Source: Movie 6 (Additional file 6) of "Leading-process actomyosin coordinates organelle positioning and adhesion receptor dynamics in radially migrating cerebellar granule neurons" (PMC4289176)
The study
The authors culture cerebellar granule neurons from postnatal day 7 mice with a small number of glia, film neurons migrating along glial fibres, and ask what the actomyosin cytoskeleton does in organelle positioning and cell adhesion.

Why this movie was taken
It is one of the acute drug experiments. Neurons were transfected with GalNAcT2-YFP (green, Golgi apparatus) and H2B-mCherry (red, nucleus). Cells were filmed first without drug, then 100 µM blebbistatin, an inhibitor of myosin II motor activity, was added to the bath and filming continued. The text gives drug addition at about 24 min, with 2 min intervals; the frames shown carry no drug label, so the exact moment on the printed clock is unsure. Addition can itself cause focus loss or a shift of the cells. Single panel, spinning disk confocal; clock in hours:minutes:seconds, from 00:00:24 to 00:47:16 over 24 frames. Scale bar 10 µm.

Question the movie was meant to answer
How do the Golgi and the nucleus move before and after blebbistatin is added, and does anything about their movement or relative position change?

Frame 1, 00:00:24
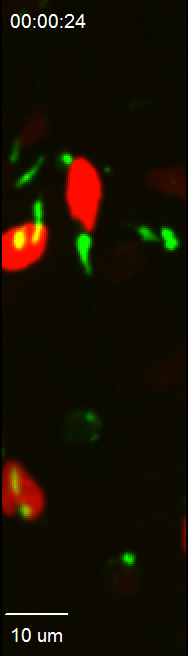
Cerebellar granule neurons migrate along glial fibres by a two-part cycle. From other work, the Golgi and centrosome advance into a swelling of the leading process, and the nucleus then follows. Microtubules and dynein link the organelles to the nucleus. Actomyosin supplies contractile force, although whether it pulls from the front, squeezes from the rear or acts through adhesion is debated. Blebbistatin stops myosin II motor activity while leaving actin filaments and microtubules largely in place, so it tests whether these organelles need that force to advance and keep their spacing.

Before drug, the neuron near the middle of the upper group looks polarized for migration. Its H2B-mCherry nucleus, about 12 µm long, narrows to a point facing a compact GalNAcT2-YFP Golgi, which itself tapers away from the nucleus, probably into the leading process. The pointed nucleus suggests forward pull or confinement in a thin cell body, but one frame cannot show movement. A small Golgi-marked spot at the opposite pole may be a fragment or belong to another cell. The two cells at the field's edge have broader nuclei with Golgi elements overlapping them in projection, so their polarity is less clear, and they could be resting neurons or glia.

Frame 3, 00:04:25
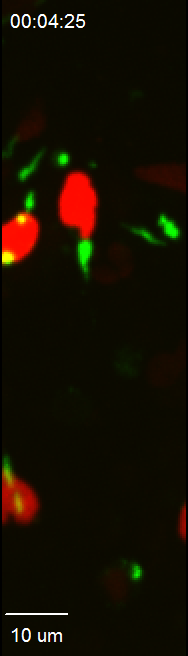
The central granule neuron is advancing toward its Golgi, so before any drug its nucleus and Golgi travel together. The H2B-mCherry nucleus narrows at the front into a blunt finger that reaches the Golgi. Its rear moves forward about 2 µm, mostly in the second two minutes, while its tip and the Golgi each advance about 1 µm. The nucleus therefore shortens as its rear catches up, and the small initial gap to the Golgi closes. The narrow nose fits a local forward pull, probably by dynein on microtubules, or a soft nucleus entering a tight process. The rear's advance could reflect actomyosin squeezing or elastic recoil; these markers cannot separate them.

Neighbouring cells move in other directions, so field drift does not explain this. The spot behind the nucleus stays put as the nucleus leaves it, making it more likely to belong to another cell. In the edge cell of the upper group, Golgi elements rearrange around the nucleus, so that cell is not static either.

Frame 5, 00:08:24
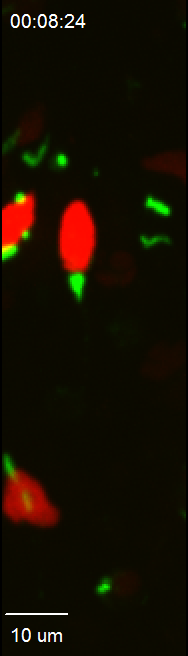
The central granule neuron has sped up and now migrates steadily, its nucleus following directly behind the Golgi. The H2B-mCherry nucleus advances about 5 µm in four minutes, roughly evenly across both halves, against 1 to 2 µm in the previous interval. Its narrow nose widens and disappears as the bulk of the nucleus moves up behind it, leaving a smooth ellipse; this fits a soft nucleus pushed or pulled past a local constriction. The rear of the Golgi keeps pace, but its forward tip advances only about 3.5 µm, so the Golgi compacts. The nucleus is probably closing on it, though membrane could also be retracting from the process. Contact persists, consistent with microtubule coupling, but does not show which organelle leads mechanically.

The spot behind stays put, further supporting its origin in another cell. In the lowest cell, the Golgi swings from one side of its dim nucleus to the other, so Golgi position is dynamic before drug even without obvious nuclear advance.

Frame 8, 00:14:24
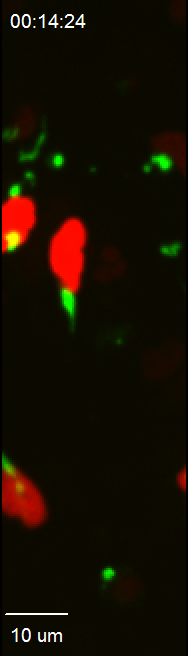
The central granule neuron, still before the stated drug time, slows and starts another extension-and-follow cycle. Its nucleus advances about 3 µm in six minutes, roughly half the earlier rate or less. The Golgi tip first stretches about 4 to 5 µm into the probable leading process over four minutes. The nuclear front then moves almost 2 µm in the last two minutes, while the tip nearly stops. The Golgi's earlier compaction was therefore transient.

The nucleus again forms a narrow nose that stays close to the Golgi, consistent with forward pulling or entry into a tight process. A notch in its flank moves with the nucleus, so it is probably a fold rather than a fixed constriction. Dynein and actomyosin could both contribute.

Across the field, one Golgi moves about 7 µm the opposite way, toward a dim nucleus, which rules out drift; whether they share a cell is unclear. Golgi mobility is thus part of the baseline.

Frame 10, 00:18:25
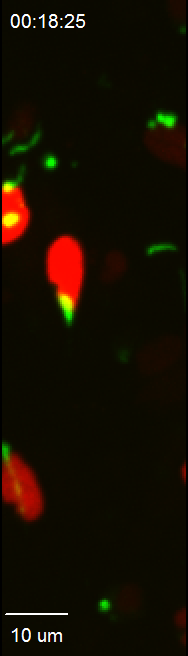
The central granule neuron is in the follow phase: its nucleus catches up with a Golgi that has largely paused. The nuclear rear advances nearly 3 µm in four minutes at an almost even pace, slightly faster than before, and the front keeps up. The rear of the Golgi moves less than 1 µm, so the nuclear nose now overlaps it in projection, probably sliding alongside. The Golgi's thin forward extension shortens by about 2 µm in the first two minutes, then its tip moves forward again by about 1 µm. Golgi advance and nuclear advance are thus only loosely coupled, even before the stated drug time. The flank notch smooths out, so it was a transient deformation, and the nucleus becomes a teardrop. Pulling from the front and actomyosin pushing from behind both still fit.

Elsewhere, the Golgi noted earlier crosses its dim nucleus to the opposite side, by repositioning within that cell or passing over another. In the lowest cell, the Golgi moves about 5 µm, outpacing its nucleus.

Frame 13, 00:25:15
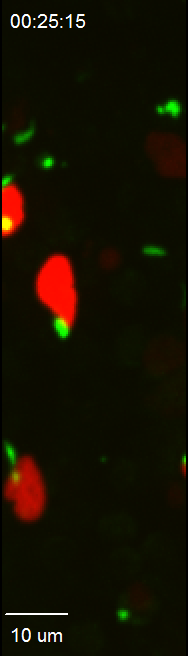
Blebbistatin has probably reached the cells by 21:15, and the central granule neuron is slowing. The two-minute rhythm breaks after 18:25, and at 21:15 the YFP channel alone gains a sudden haze that also outlines unlabelled neighbouring cells and persists. Blebbistatin is fluorescent (PMC4886532), and a companion movie with jasplakinolide has a similar timing break without such a haze, so drug uptake explains it better than refocusing, though the frames carry no drug label. This would place addition slightly before the stated 24 min.

The nuclear rear still advances nearly 3 µm in almost seven minutes, about 0.4 µm per minute against 0.7 before, falling to 0.3 in the last two minutes. The stall is therefore not immediate, perhaps because the drug needs minutes to act. The Golgi shortens from about 5 to 3.5 µm, mainly because its rear moves forward 4 µm while its tip gains about 2 µm. Nuclear nose and Golgi stay in contact, so the link between them persists. The nucleus bulges to one flank, perhaps because tension or lateral confinement is relaxing.

Several neighbouring Golgi shorten too, fitting reduced actomyosin tension, but the central Golgi also compacted before drug, so this is only suggestive. The bottom Golgi still shifts around its dim nucleus, so organelle movement has not stopped.

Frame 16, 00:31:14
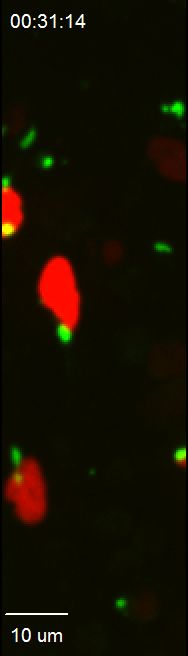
The central granule neuron has essentially stalled. Over six minutes its nuclear rear advances only about 0.3 µm, the slowest stretch so far, and a neighbouring nucleus shifts similarly, so little of this is migration. The Golgi body creeps forward just under 1 µm and compacts slightly. By 31:14 a faint GalNAcT2-YFP strand with a small bead lies 3 to 4 µm ahead of it, like those seen ahead of the Golgi before drug, but the main Golgi does not stretch into it. This is what losing myosin II force predicts with the drug haze still present, although a long natural pause or light damage, which blebbistatin worsens under blue illumination (PMC4886532), remains possible.

The nucleus keeps its tapered nose and flank notch, with the Golgi still at its tip. Contact and polarity therefore outlast movement, probably held by microtubule linkage or local confinement, and the nucleus does not recoil as if released from strong tension. A tiny Golgi-marked spot appears over the nucleus at 27:14 and settles at its flank, perhaps a Golgi fragment or part of another cell.

Other organelles still move: the bottom Golgi shifts nearly 2 µm around its dim nucleus, and another small Golgi-marked spot travels almost 3 µm while decelerating. Some transport thus persists, probably microtubule-based.

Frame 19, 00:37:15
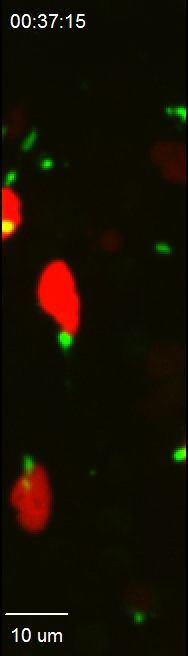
The central granule neuron stays almost stalled, as continued loss of myosin II force would predict if blebbistatin is acting. Its nuclear rear advances about 0.6 µm in six minutes, and stationary Golgi spots suggest a few tenths of that is field shift. The Golgi gains about 1 µm, more than half in the last two minutes, while rounding and shortening slightly. Ahead of it the faint GalNAcT2-YFP strand persists and carries a small bead about 5 µm in front at 35:15 and 37:15. Golgi-derived membrane probably still enters the leading process along microtubules, yet the main Golgi does not stretch after it as it did before drug. The tapered nucleus still touches the Golgi, so coupling and polarity again outlast migration.

Elsewhere, movement is reduced rather than abolished. The bottom Golgi swings about 3.6 µm around its dim nucleus, which shifts about 1.5 µm the other way, so the pair may be rotating. The large notched nucleus drifts just over 1 µm away from its Golgi side, and its Golgi follows about 2 µm, so here the Golgi trails. A dim nucleus beside the central cell moves about 1.5 µm in the opposite direction. Myosin II loss therefore does not freeze organelles, though relaxation or passive displacement could contribute.

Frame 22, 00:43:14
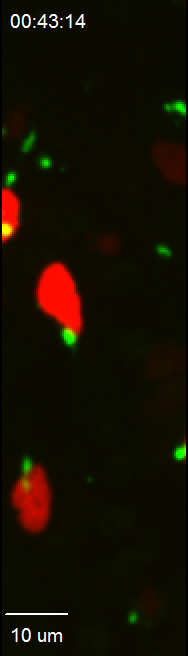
The central granule neuron has now stopped, as sustained loss of myosin II force predicts if blebbistatin is acting. Its nuclear rear shifts only about 0.4 µm in the first two minutes, when a neighbouring nucleus shifts similarly, then stays put. The Golgi does not advance. It slips back about half a micrometre and sideways by slightly more, overlapping the nuclear nose, so the residual forward creep seen earlier was not sustained. Slight relaxation of tension ahead could explain this, but so could small rearrangements of a stationary Golgi. The tapered nose and contact persist, so stopping does not require uncoupling.

By contrast, the lowest cell's Golgi jumps about 5 µm to the opposite side of its nucleus in two minutes, pauses, then returns about 6 µm. Its steps averaged about 3 µm per two minutes before drug and stayed at 2 µm or less between 21:15 and 35:15, so it had quietened and is now at least as mobile as before. Microtubule motors could drive this, or a loosely attached cell could be rotating. The large notched nucleus and its Golgi stay still, so the response differs among cells.

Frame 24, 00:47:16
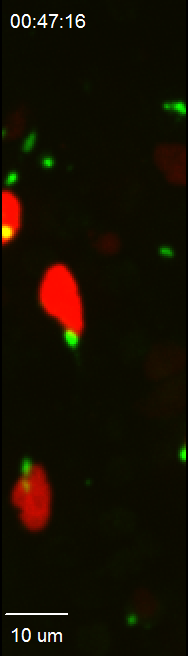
The central granule neuron remains stopped to the end. Its nucleus shifts only 0.3 to 0.4 µm, mostly sideways, and neighbouring Golgi spots move similarly, so this is not migration. The Golgi moves with it, keeping contact with the nuclear nose. The faint GalNAcT2-YFP strand ahead of the Golgi brightens at its base and reaches 2 to 3 µm beyond the tip, perhaps a membrane tubule on microtubules, but the main Golgi does not follow.

The lowest cell's Golgi makes another excursion, smaller this time: nearly 2 µm out in two minutes, then back. The large notched nucleus and its Golgi stay still.

The neuron's Golgi and nucleus thus changed from advancing by cycles to a lasting halt, with no separation or recoil. The nucleus was still moving at about 0.7 µm per minute up to 18:25, just before the haze that probably marks blebbistatin, and it stalled within about ten minutes of it. Myosin II is therefore probably needed to advance both organelles, but not to hold them together. One neuron, with no untreated control here, cannot exclude a natural stop or phototoxicity.

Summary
Granule neurons migrate by advancing the Golgi into the leading process and drawing the nucleus after it. Microtubule motors and actomyosin are the candidate force generators. From 00:24 to 18:25, the central neuron's nuclear rear advanced about 12.5 µm, averaging 0.7 µm per minute and fastest from 04:25 to 08:24. The Golgi moved in steps: it compacted, stretched forward by 14:24, then largely paused by 18:25 while the nucleus caught up. The nucleus changed from pointed to elliptical and back to tapered, so it is soft and under changing local force or confinement. Blebbistatin was reportedly added near 24 min, but a sudden haze in the YFP channel at 21:15, after a break in frame timing, suggests it was already in. The neuron slowed to about 0.4 µm per minute by 25:15 and had essentially stalled by 31:14. From 25:15 to 47:16 its nuclear rear moved under 2 µm, part of that field shift. The Golgi became short and compact, crept forward until about 37:15, then stopped advancing, still touching the nuclear nose. A faint Golgi-marked strand and beads still appeared in the process ahead. The lowest cell's Golgi quietened between 21:15 and 35:15 but then jumped around its nucleus again, so the treatment did not stop all organelle movement.

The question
Before drug, Golgi and nucleus advanced together, with loosely timed alternating steps (00:24 to 18:25). Afterwards both slowed and stopped advancing, while their order and contact persisted (31:14 to 47:16). The distance between their centres narrowed from about 9 to 6 µm before drug, as the nucleus caught up and the Golgi shortened, then held at 6 to 7 µm to the end. The movie answers the descriptive question clearly for this neuron, but the causal one only partly. Myosin II activity is probably needed to advance both organelles and not to hold them together. The slowdown follows the haze rather than preceding it, which strengthens the link. However, only one neuron migrates clearly, the addition frame is unmarked, blebbistatin is phototoxic under blue light (PMC4886532), and there is no vehicle control or washout. The movie cannot tell whether myosin II pulls, pushes or acts through adhesion. From other work, myosin II drives actin flow into the leading process that positions the centrosome (PMC5331215), which favours pulling from the front.

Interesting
First, the stalled nucleus keeps its tapered nose for about 20 minutes. Confinement or microtubule pulling may maintain this shape without myosin II force. The persistence is clear, its cause is not. Labelling the membrane and microtubules, then inhibiting dynein or cutting the process by laser during blebbistatin, would separate these possibilities.

Second, the lowest cell's Golgi makes steps of up to nearly 5 µm around its nucleus before drug and up to 6 µm late in treatment, with a quieter spell between. It could be searching for an axis of polarity, or the whole cell could be rotating. I am confident of the movement, less so that the dim nucleus belongs to it. A centrosome marker with a membrane label, with and without nocodazole, would help.

Third, the central neuron's Golgi shortens from about 6 to 3 µm, and some neighbouring Golgi shorten around the time the haze appears. Lost tension is possible, but compaction began before drug, and rotation or focus could mimic it. Volumetric imaging with vehicle controls and washout would test this.

